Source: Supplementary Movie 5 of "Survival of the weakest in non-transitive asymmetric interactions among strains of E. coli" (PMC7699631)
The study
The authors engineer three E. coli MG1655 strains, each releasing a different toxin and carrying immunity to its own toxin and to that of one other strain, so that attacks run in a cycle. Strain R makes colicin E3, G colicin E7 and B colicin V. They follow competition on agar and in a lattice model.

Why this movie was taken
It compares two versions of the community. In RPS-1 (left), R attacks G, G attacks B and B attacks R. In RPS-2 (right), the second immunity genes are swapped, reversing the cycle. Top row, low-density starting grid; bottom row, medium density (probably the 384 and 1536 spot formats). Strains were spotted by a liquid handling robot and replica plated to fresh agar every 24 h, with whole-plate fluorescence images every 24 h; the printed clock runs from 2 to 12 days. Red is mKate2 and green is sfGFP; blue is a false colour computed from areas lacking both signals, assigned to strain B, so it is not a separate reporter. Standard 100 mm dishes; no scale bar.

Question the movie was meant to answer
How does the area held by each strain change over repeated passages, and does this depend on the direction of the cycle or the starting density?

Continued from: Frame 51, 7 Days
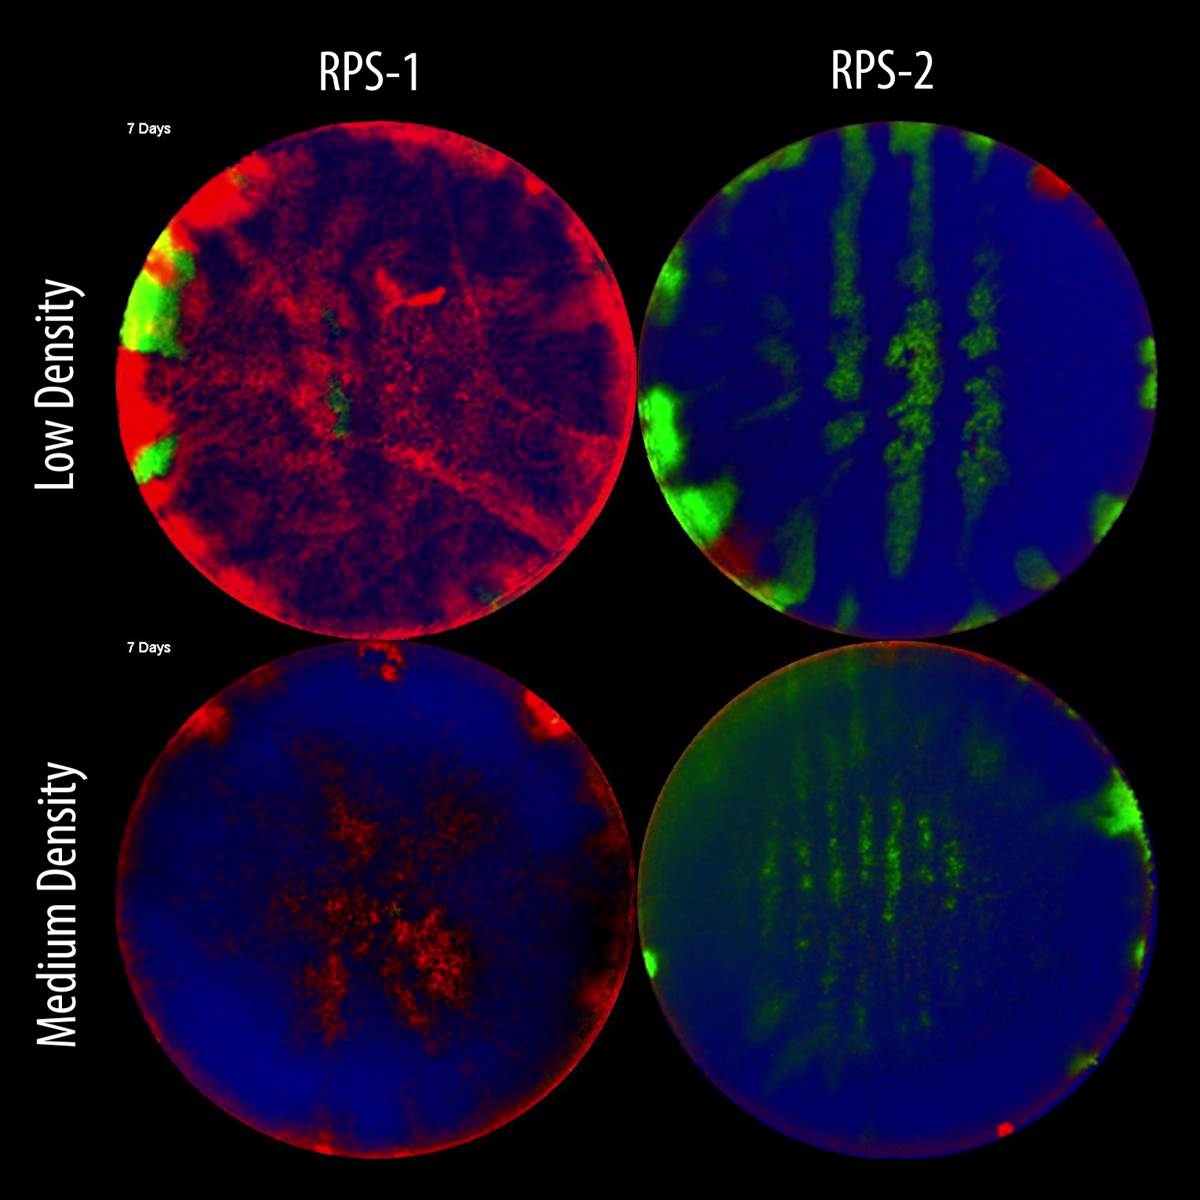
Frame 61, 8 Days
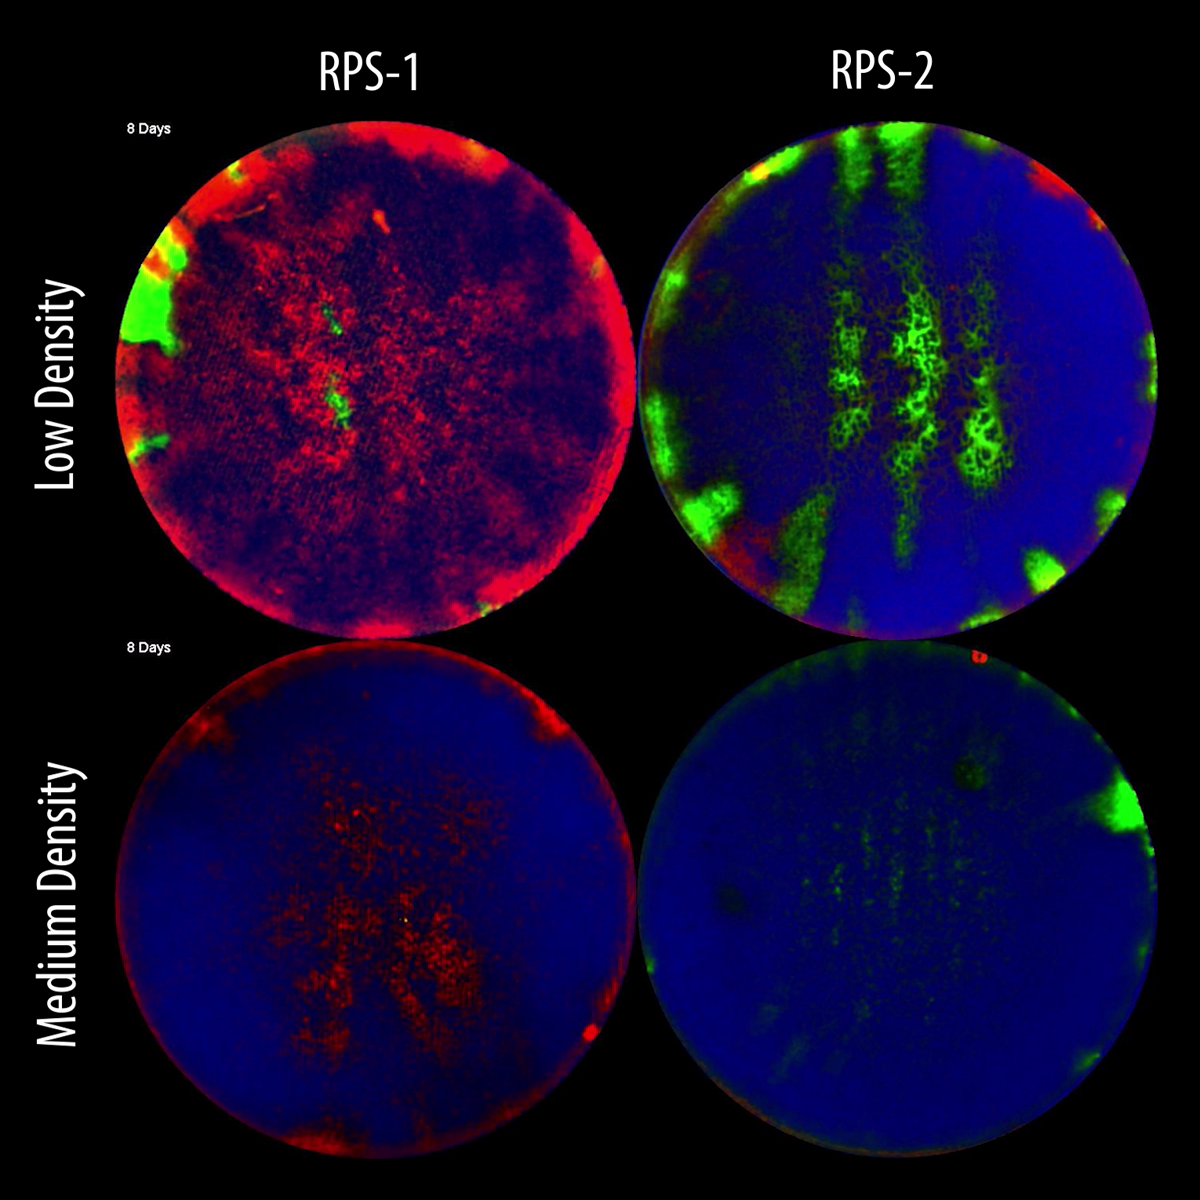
B keeps breaking up G in low-density RPS-2, now from within the columns as well as along their edges. The columns open into a mesh of G around rounded dark pockets, their stretches toward one rim thin to faint threads, and the flank strands vanish. B cells transferred among G could have founded these pockets and enlarged them with colicin V. However, a faint mesh also runs between columns, so uneven transfer probably shapes it too. The brighter sfGFP in the remaining G may reflect local density or display scaling, not recovery. R persists at its rim site beside B and strengthens at a second one nearby; E3 could be opening that ground, though smearing could also seed it.

In low-density RPS-1, G's central remnants and largest rim patch survive. R's wedge still splits one end of that patch and overlaps sfGFP there, while the main body stays uniformly G, so R's entry is local. The straight streaks are gone, as expected of transfer marks.

Medium-density RPS-2 retains only G specks and rim patches within B. In RPS-1, R's central clumps break into finer grains but persist.

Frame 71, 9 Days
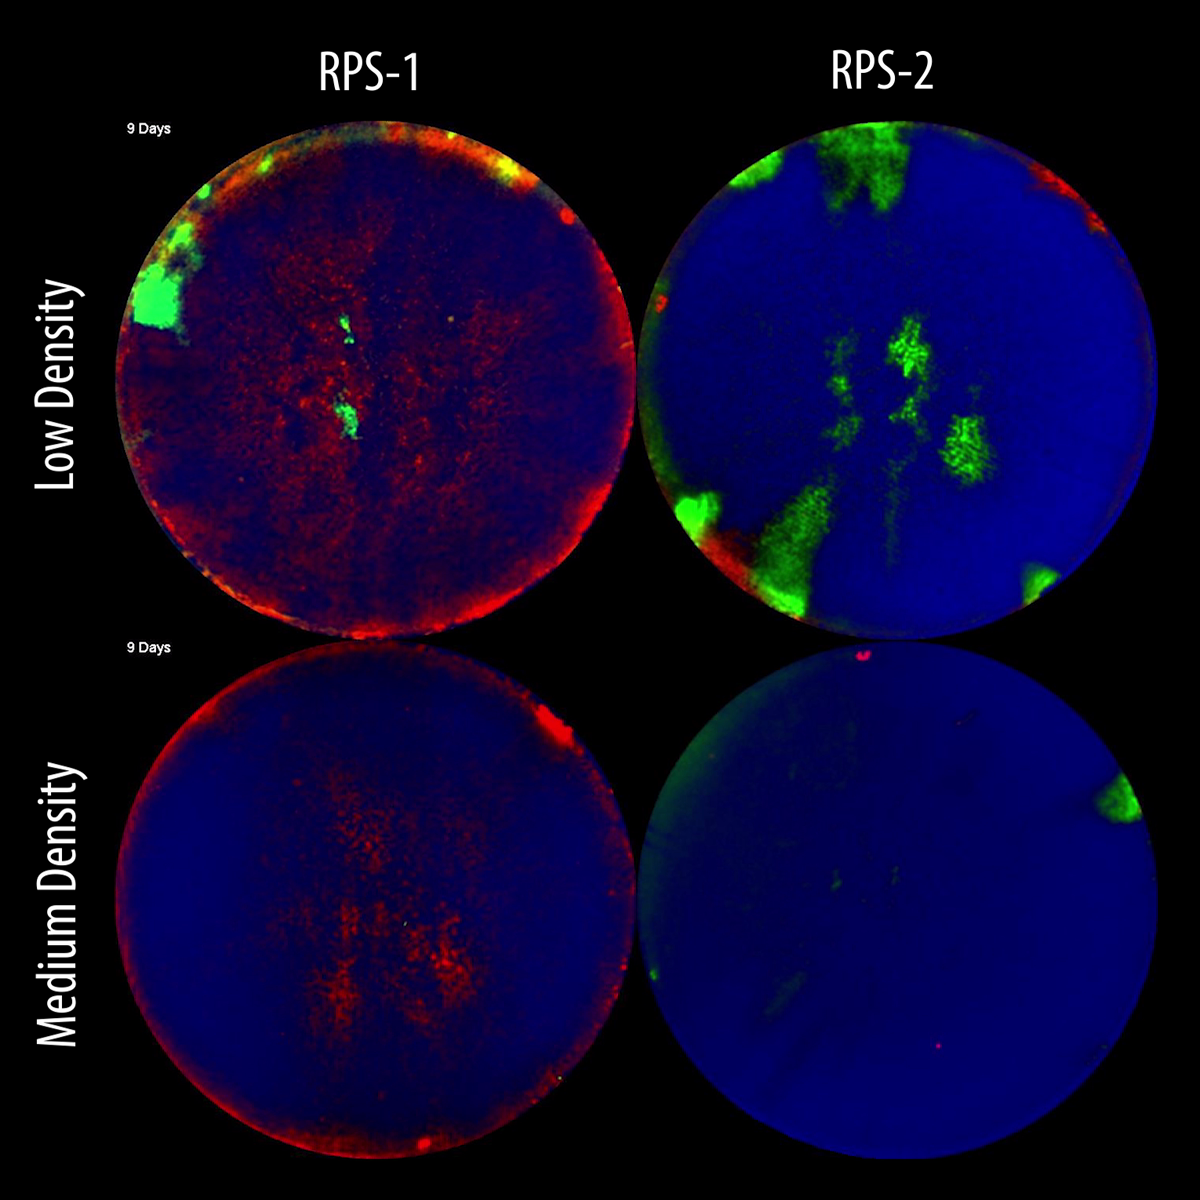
B is the likely gainer in both RPS-2 communities. In low-density RPS-2, G's mesh collapses into isolated islands, roughly halving its area, and several rim patches disappear, consistent with colicin V closing in on thin threads first. Two neighbouring G columns at the rim join, and R persists between G patches on one rim and extends along another bordered by B, so local outcomes vary.

Low-density RPS-1 is harder to read. The mKate2 lawn dims across the plate to about 55-60% of its previous level, in bright grains and faint areas alike. Such an even fall is what display scaling or poorer overall signal would give, rather than B selectively killing R, even though G's decline should have released B. G's two central remnants barely change, perhaps because few R cells beside them now release E3. G's main rim patch breaks up at the end where R's wedge had entered, while its compact body holds, which suggests E3 acts mostly at that contact.

Medium-density RPS-2 keeps essentially one large G rim patch. In RPS-1, R's central grains thin further within B.

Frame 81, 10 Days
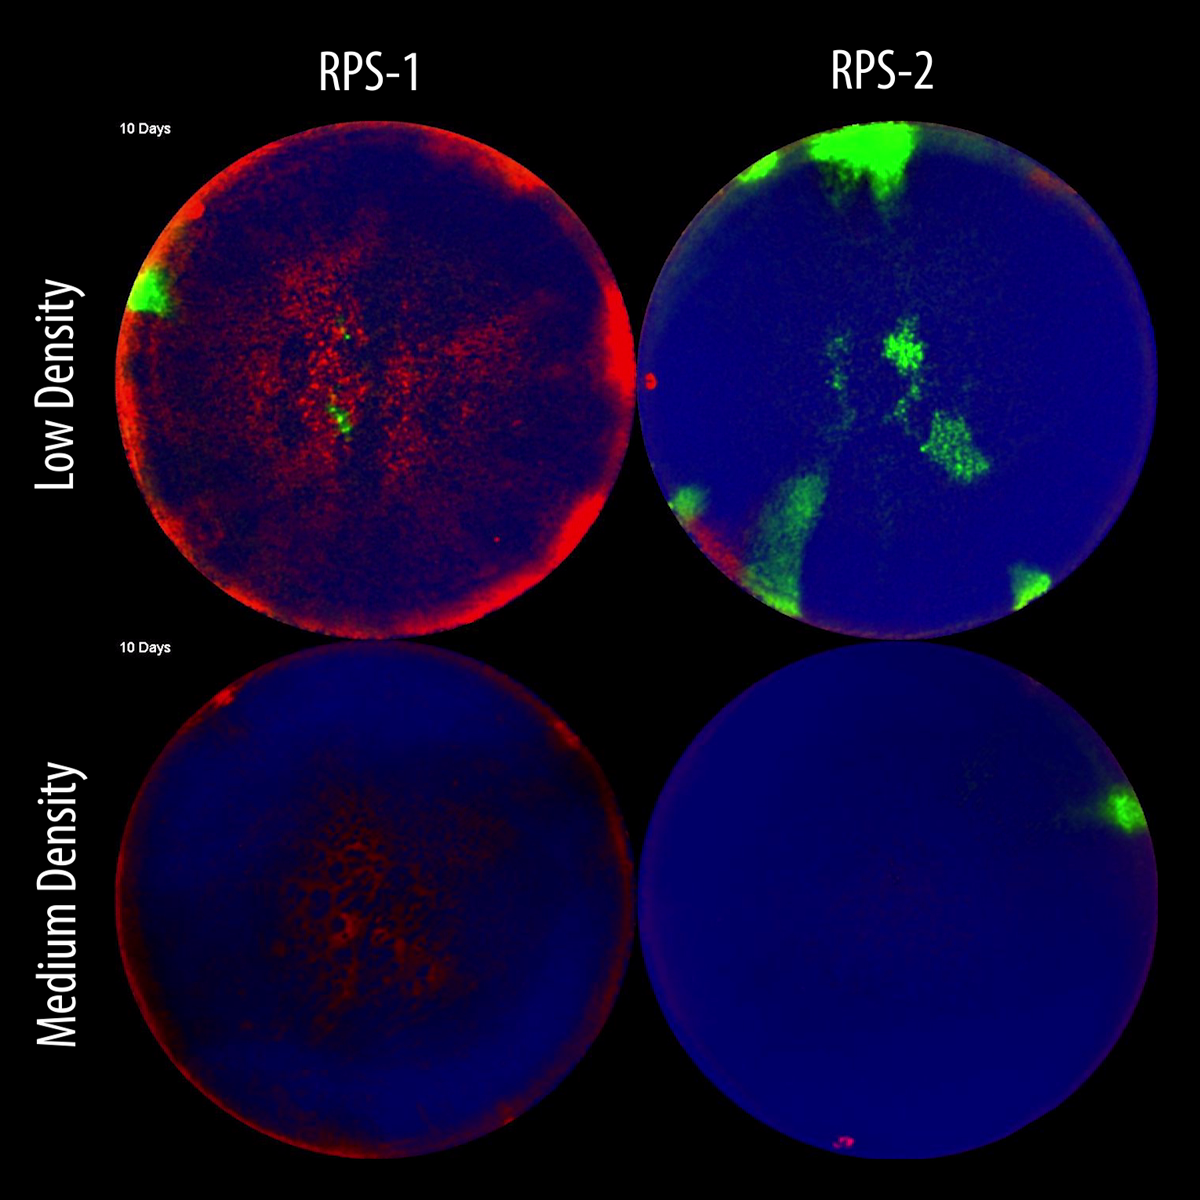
R is still eliminating G in low-density RPS-1: G's small rim patches disappear, its main one shrinks to a wedge, and its central remnants dwindle to specks, leaving about a third of the previous G area. R flanks the wedge along the rim and surrounds the specks as bright grains, so enough E3 is probably still being released at those contacts. R's mKate2 is stronger in the grains and rim, but the lawn between them hardly changes, so the movie shows denser or brighter R there rather than new territory, and display scaling could inflate it.

B continues to exclude G in medium-density RPS-2, where the central specks vanish and only a smaller rim patch persists. An isolated mKate2 spot at the rim is too small to show R's recovery. In medium-density RPS-1, R dims and forms a mesh around rounded dark pockets, perhaps B microcolonies killing R outward with colicin V.

In low-density RPS-2, one central G column thins to grains, but compact islands persist and the largest rim patch brightens. Thick patches probably protect interior cells; faint scattered G around them may be transfer smear. R fades along much of the rim.

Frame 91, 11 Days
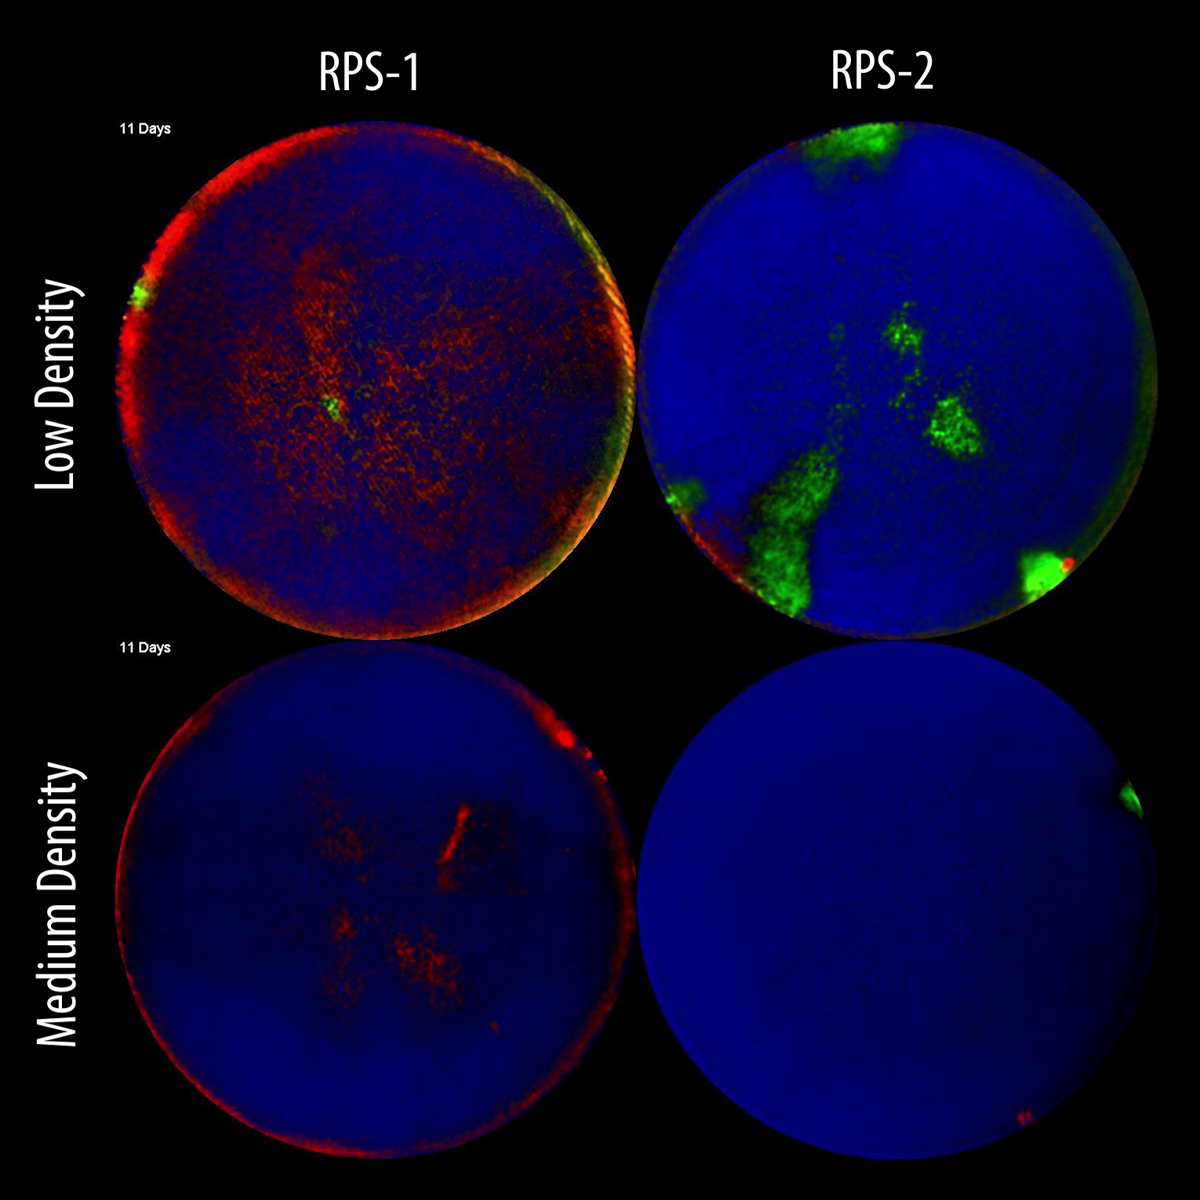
B is close to excluding both other strains in medium-density RPS-2, where G's last rim patch shrinks to a sliver, as expected with R too scarce to check colicin V producers. The isolated mKate2 spots in both RPS-2 communities vanish and others appear elsewhere along the rim, so they are probably plate marks or stray transfers rather than persistent R colonies. In medium-density RPS-1, R's central mesh breaks into separate clusters, supporting continued killing by B; the new straight bar is probably a transfer mark.

Low-density RPS-2 still shelters G. The largest rim patch shrinks sharply and dims, its neighbour nearly disappears and one central island halves, yet the broad column holds and another rim patch grows. R persists beside that column.

In low-density RPS-1, G's rim wedge is cut to a spot between stretches of R, as expected from E3. R dims fairly evenly across the lawn, which display scaling could cause, but its rim on the far side weakens more and area lacking both reporters opens there, so B may be advancing locally. The mixed-reporter rim glow is probably an edge artefact, not returning G.

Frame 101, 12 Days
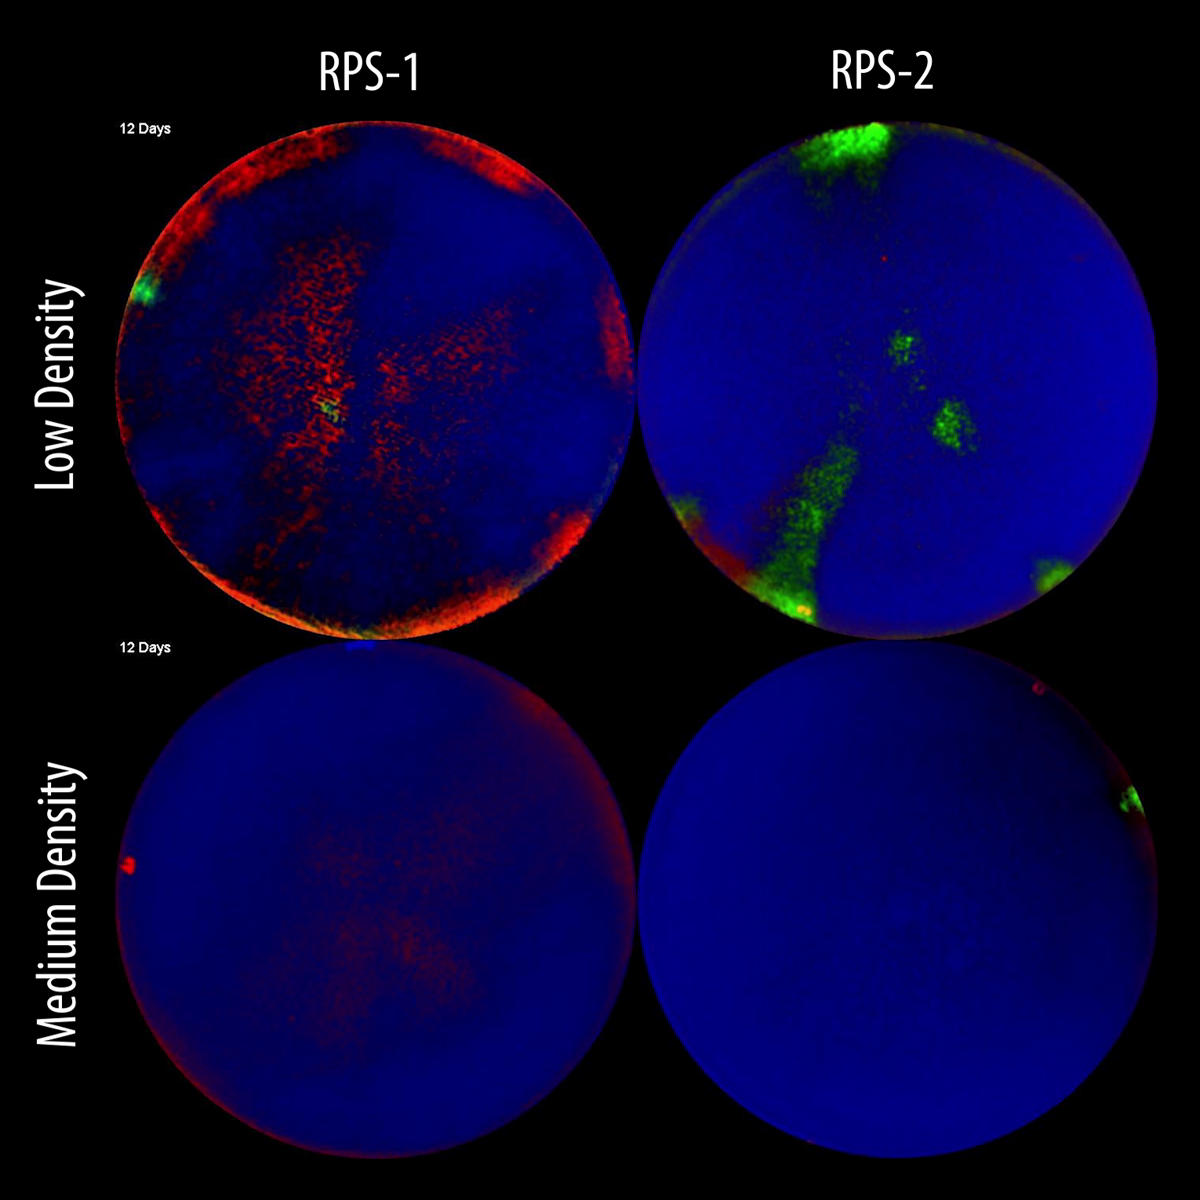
B ends as the main holder of all four plates, whichever way the cycle runs, and is probably still gaining on its prey. In low-density RPS-1, broad lanes lacking both reporters now separate R's central wedges from its rim patches, as expected from colicin V. R's bright grains hold their level while the faint lawn between them drops out, through loss of sparse R or a change in display background. In medium-density RPS-1, R's clusters fade to haze. In low-density RPS-2, G's two central islands halve and its wide column narrows; one smaller rim patch dims, although the largest brightens, and R persists beside the column. The medium-density G sliver barely changes.

Direction therefore seems to decide which rival is lost first, R's victim G or G's victim R, while density mainly sets the pace. In both cycles B's prey suppressed B's attacker. The authors' lattice models, with strengths from liquid kill curves, give colicin V the lowest kill probability (0.1) in both cycles and also end with B holding most of the grid. That supports survival of the weakest killer, although strengths on agar are not measured here and B's area is inferred from absent fluorescence.

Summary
Three E. coli strains compete on agar by releasing diffusible toxins, and replica plating hands each day's territory to the next day's survivors. At day 2 low-density patches still follow the spotted grid, with B visible as faint spots. At medium density R's victim, the target of colicin E3, already does badly: G is reduced to small colonies in RPS-1, and B is undetectable in RPS-2, where G dominates. In RPS-1, G is almost gone by days 3-5 at medium density and falls at low density from about 21% of the plate on day 4 to 7% on day 5 and under 1% by day 10. Losing G, the only strain that attacks B, probably frees B to kill R with colicin V: area lacking both reporters surrounds R by day 5 at medium density. At low density, R and B blur into a dim lawn from day 4, and clear lanes separate R's remnants only by day 12. In RPS-2, G spreads first, to about half the low-density plate by day 4, and R dwindles by day 5. B, relieved of R, then breaks G into columns, islands and rim patches over days 5-12, faster at medium density. B finishes with most of every plate, although small R or G remnants persist. Transfer marks and display scaling make daily brightness an unreliable measure of abundance.

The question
The movie answers this partly. B gains the largest area in both cycles and at both densities by day 12. Direction changes the order of loss: G declines first in RPS-1, leaving R as the main remnant, whereas in RPS-2 R is lost before G, after an apparent early collapse of B at medium density. Higher density speeds the succession: medium-density plates are mostly B by days 5-7 in RPS-1 and by days 8-9 in RPS-2, while low-density plates keep larger rivals at day 12. The authors' lattice models of both cycles, in which colicin V is the weakest toxin, give the same order and also end mostly B, as do their randomly seeded RPS-1 plates over about four weeks. The limits are one plate per condition, B inferred from absent fluorescence (bare agar on day 2, intermixed lawn on days 4-8 in low-density RPS-1), differences already present at day 2, and unfinished exclusion.

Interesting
Losing strains last longest beside the enemy of their killer. In low-density RPS-2, G's broad column adjoins R, which attacks B; in RPS-1, R's central wedge surrounds G's last remnant, and G attacks B. In the authors' randomly seeded RPS-1 plate (1:1000), one adjoining pair of R and G persists inside B from about day 20 to day 29 while R elsewhere fades. Local protection is therefore plausible, with low to moderate confidence. Removing the protecting patch, or using toxin-null protectors, would test it.

Remnants survive mainly at the centre and rim, while the zone between clears first (medium-density RPS-1, days 5-7; low-density RPS-2, day 7). The pattern is clear, but uneven transfer pressure, nutrients or toxin-resistant mutants could explain it. Shifting the grid, passaging a toxin-free mixture and challenging reisolated cells with purified toxin would separate these.

The eventual winner may have come back from near loss. In medium-density RPS-2, B's lattice places look empty at day 2, yet rounded dark pockets riddle the G and R mesh at day 4 and B holds nearly everything by day 9. The authors' RPS-2 model likewise reduces B to scattered refuges before they expand. Here the pockets could be transfer texture, so confidence is low to moderate. A reporter in B, plate counts on day 2 and a colicin V-null B would test this.

